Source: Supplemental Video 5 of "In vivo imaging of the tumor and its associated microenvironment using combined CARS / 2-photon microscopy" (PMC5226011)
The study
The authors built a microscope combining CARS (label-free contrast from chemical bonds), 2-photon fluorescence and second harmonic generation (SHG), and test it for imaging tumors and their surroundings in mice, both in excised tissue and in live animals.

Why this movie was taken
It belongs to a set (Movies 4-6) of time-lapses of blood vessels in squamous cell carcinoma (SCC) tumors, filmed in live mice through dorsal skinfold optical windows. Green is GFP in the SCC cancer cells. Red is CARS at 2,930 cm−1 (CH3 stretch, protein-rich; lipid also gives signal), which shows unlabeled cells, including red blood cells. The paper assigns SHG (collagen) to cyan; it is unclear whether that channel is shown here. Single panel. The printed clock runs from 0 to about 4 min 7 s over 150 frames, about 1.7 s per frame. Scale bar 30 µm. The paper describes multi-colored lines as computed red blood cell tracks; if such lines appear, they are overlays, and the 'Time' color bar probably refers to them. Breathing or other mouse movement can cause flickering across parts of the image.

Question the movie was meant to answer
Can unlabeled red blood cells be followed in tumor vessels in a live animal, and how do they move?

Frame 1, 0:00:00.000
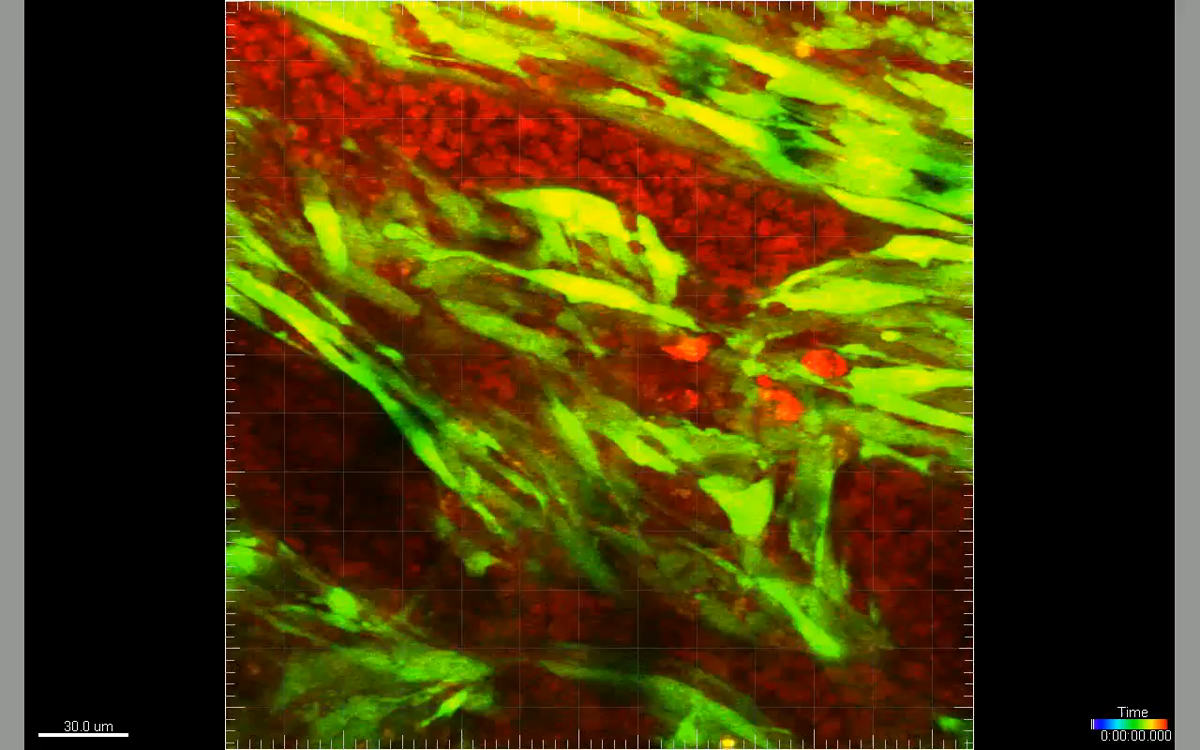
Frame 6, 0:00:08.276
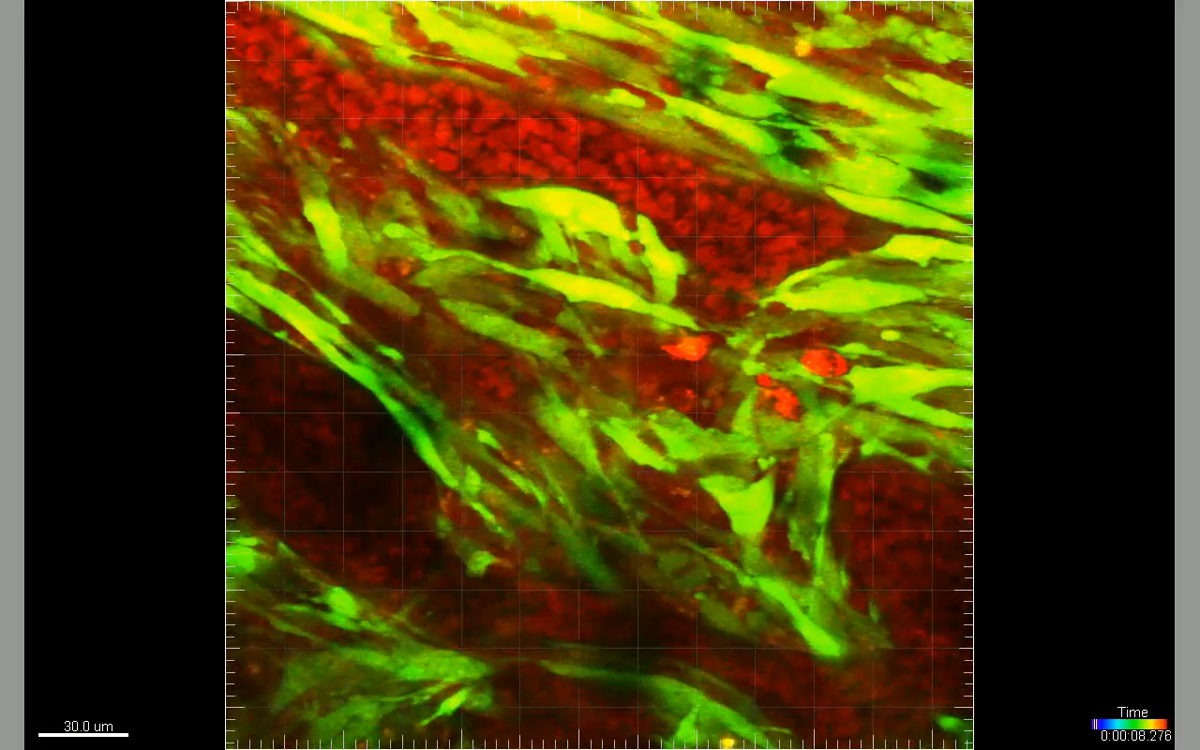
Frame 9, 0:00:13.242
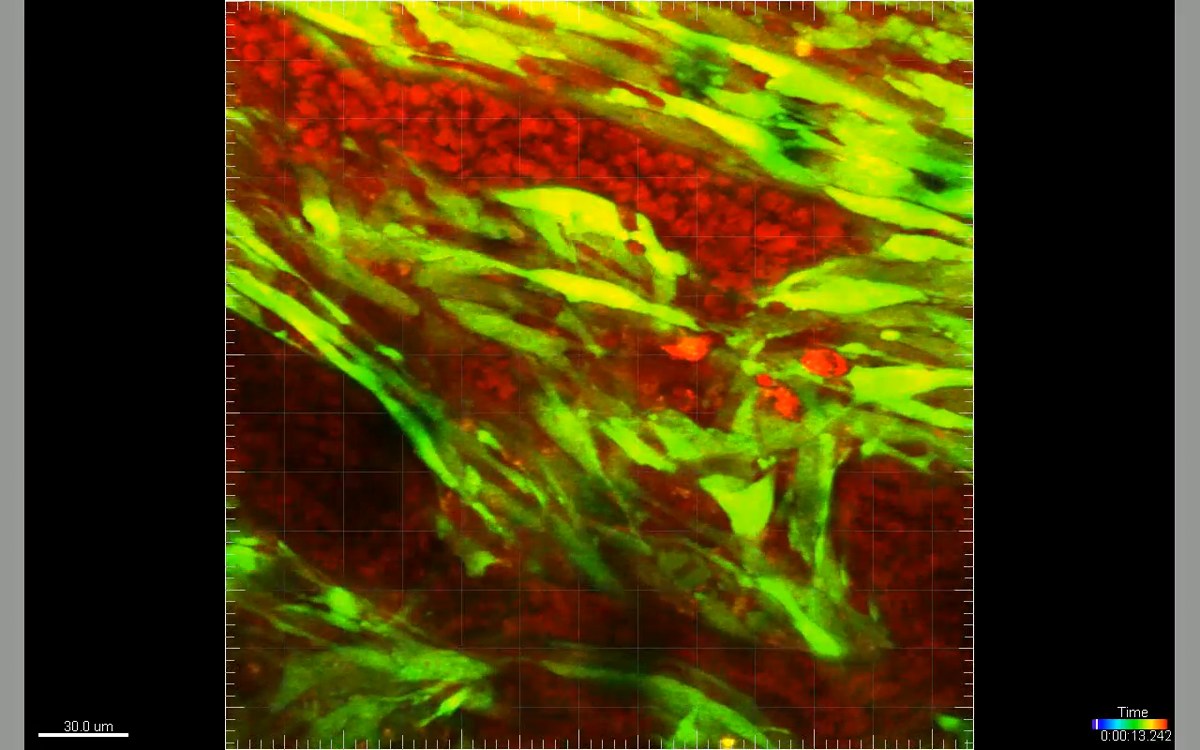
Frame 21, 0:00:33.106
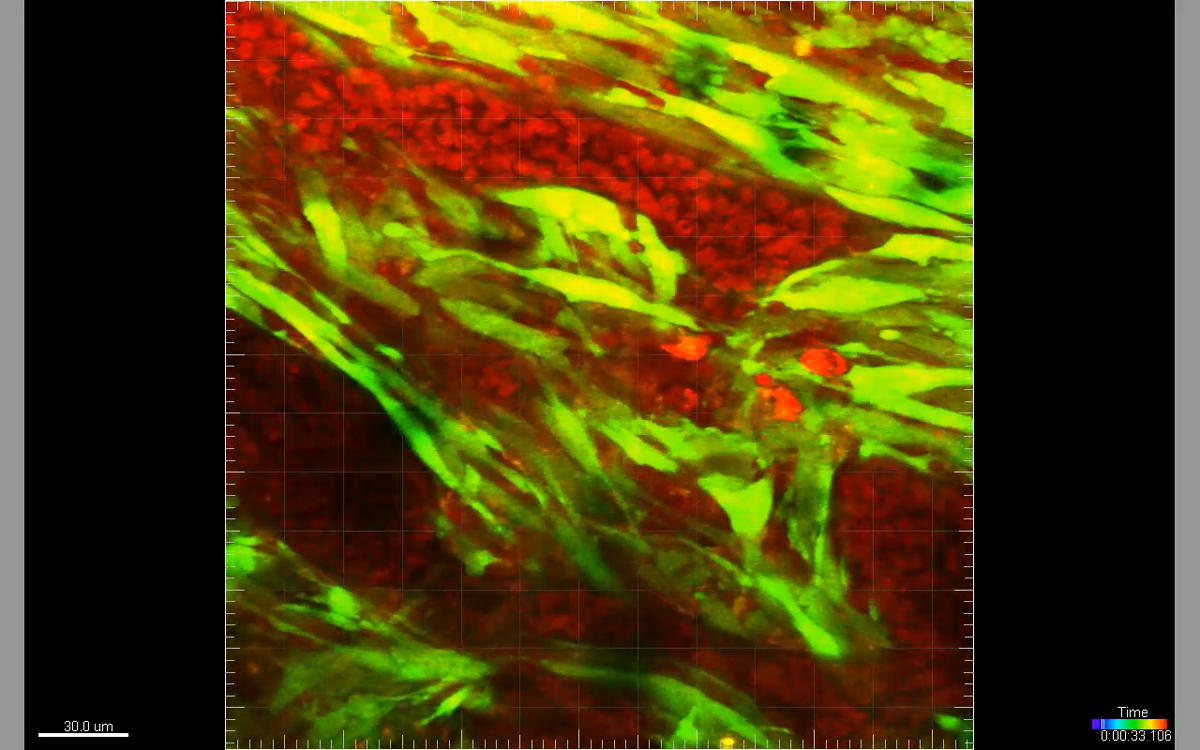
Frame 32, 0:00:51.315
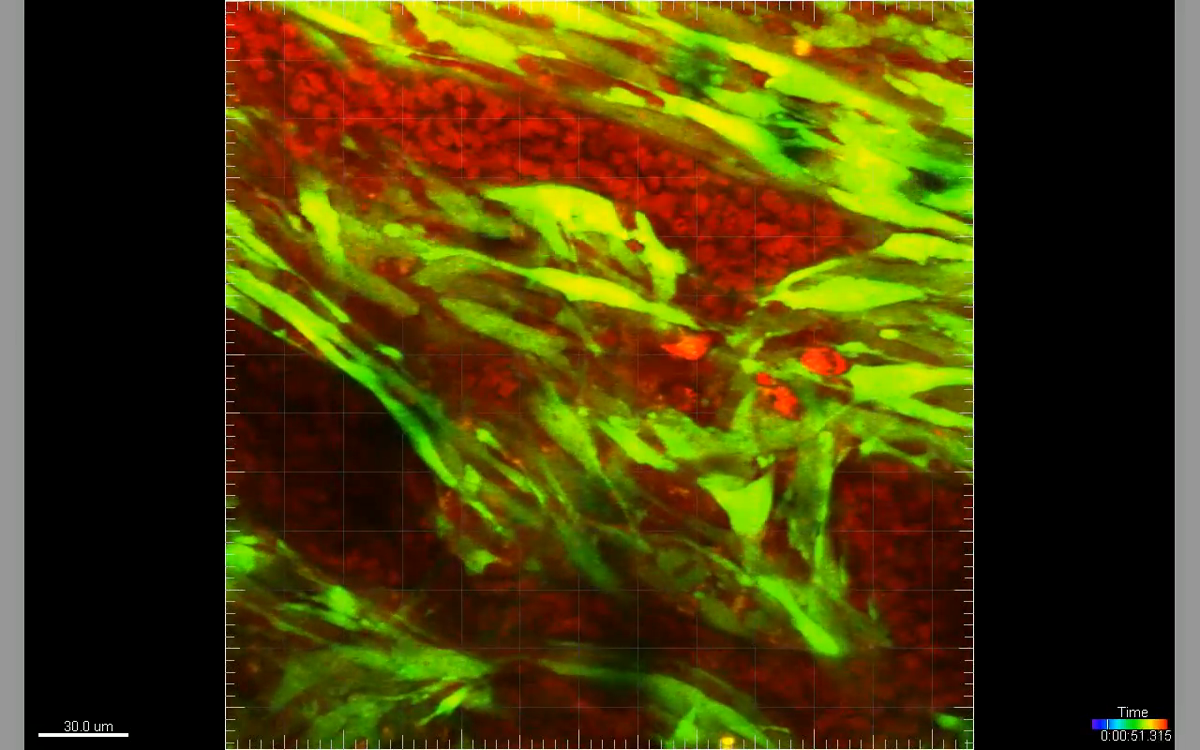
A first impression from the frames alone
Neighboring tumor channels cross zero flow at different times, the slow large vessel first. The notes place the turn at about 0:35-0:45 in the middle of the large vessel, 1:10-1:15 beyond the rod-like cell, and by about 1:35 below the long strand. For about 30-50 s some channels therefore ran in opposite senses or stood still while others moved. In viscous flow through rigid branches fed by one changing pressure difference, all branches should turn together. The stagger suggests at least two boundary pressures changing separately, or compliant walls that store and release blood. The reversal itself is known from tumor vessels in window chambers; this local order of turning is the less expected part.

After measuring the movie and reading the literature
Tumor channels reverse at different times, largely in step
In one live mouse tumor, blood in neighboring channels turned around up to half a minute apart, yet the channels largely sped up and slowed down together, so separate or delayed driving pressures are not needed to explain most of it.

What cannot be tested here comes first: pressure was not measured, connections outside the plane are unseen, and no other movie shows a network turning. The cause is inferred, from one field in one animal.

The observation is real. Red blood cells slow, stop and swing back, visibly in kymographs. The large vessel turned first, at about 35-37 s in 4 of 4 regions. The left channel, bottom channel and upper-left side-branch, 3 of 3, turned at 69-73 s and finally at 89-92 s. The left channel lagged the large vessel by 29.5 s (95% CI 22.6-39.3). The channel beyond the rod-shaped cell lies between, at 53-64 s, but its linear estimate shifts from 70 to 58 s with the tracking interval. Tissue motion is too small to cause the stagger, and synthetic turning times were recovered in 5 of 5 cases.

The inference does not follow. One changing pressure turns all rigid branches together only in a network with two ends. With more, each branch has a steady flow plus its share of the changing drive, and passes zero when they cancel.

Most of the data fit that simpler rule. One waveform carries 87% of the variance over 30-125 s. The waveform of the other regions, scaled and offset, predicts the last crossing within 5 s in 10 of 11 regions. The offset is free, so this describes rather than proves. A stronger point is that the pulses coincide within about 2 s, so the stagger is not a 30 s delay; small lags follow image row, as line scanning would give, though somewhat more steeply. Tissue beside the large vessel barely moved, which speaks against wall storage in the plane but not in depth.

Some results go against a single waveform. It predicts a crossing at 54-55 s in all 5 late regions that none shows, and so gets the first crossing right in only 6 of 11. A second, weaker changing pressure remains possible. Speed also falls along the large vessel toward its broad end, which I attribute, untested, to branches out of plane.

One steady path is seen: in 44 of 56 samples before 95 s, blood entered by the side-branch while it left by the vessel's mouth. That such loops supply the offsets is inference.

The paper tracks only the upper-left part of the large vessel and gives one mean speed; I found no mention of reversal. Video 6 has steady directions and no shared rhythm; Video 4 is too noisy to decide. Unsteady tumor red cell flux is known (PMC2033835), and models allow reversed flow in redundant branches (PMC9270315). What is left is a measured order of turning: a new case of a known kind.

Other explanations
1. Two boundary pressures changing separately: 25%. For: missing 54-55 s crossing in 5 of 11 regions and 13% of variance outside the first component. Against: second component only 5%. No formal test of one against two components was run.
2. Compliant walls: 10%. Lags under 2 s, mostly by row. Tissue beside the trunk moved 0.2 px or less, to 0.5 px at the broad end and near the mouth, while cells moved 56 um at B1 and 96 um at the mouth after 45 s. Against this exclusion: speed falls from about 0.8 um/s at the mouth to 0.09 at the broad end, as in a blind sac that empties; I infer out-of-plane branches, but depth change is untested.
3. Unconnected upper and lower networks sharing a systemic or window pressure: cannot be excluded, about 25%, overlapping with the best explanation. The side-branch turned 3.3 s (1.2-5.5) after the left channel, a hint only.
4. Tissue drift or scanning artefact: under 5% for the stagger.
5. Tracking bias from overlay or aliasing: under 5% for the two-group order, which holds at lags 1, 2 and 4; larger for the right channel, whose order against the late group is unsure.

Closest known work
Nearest opened: PMC2033835 (Chaplin & Hill 1995). Same: red cell flux in mouse tumors is unsteady, at least 2-fold in over half of microregions within an hour; it cites chaotic microflow with temporarily unperfused vessels. Differs: 2-min averages, no direction, no neighboring vessels.
PMC9270315 (opened by keyword): model in which a redundant branch may carry zero flow or either direction, and oscillate. Differs: theory, hematocrit-driven.
PMC6048163, PMC8669669, PMC6750893 (opened by keyword): nothing on staggered reversal found. PMC12425429: abstract opening only.
Flow reversal in tumor window chambers is established knowledge, but I opened no primary report of it.
Left as new: measured order of turning, with a common waveform, in neighboring channels of one field.

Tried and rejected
Delay model (same waveform shifted by 30 s): rejected, pulse lags are under 2 s. Tissue motion: too small. Right channel after about 120 s at lags 2-4: decorrelated, discarded. Middle region: no coherent flow in the kymograph. A strict single-waveform account: not kept, because 5 of 11 regions miss a predicted crossing. Pulsing period: not settled, about 30 s by spectrum in a 95 s window and about 20-30 s between peaks; source unknown.

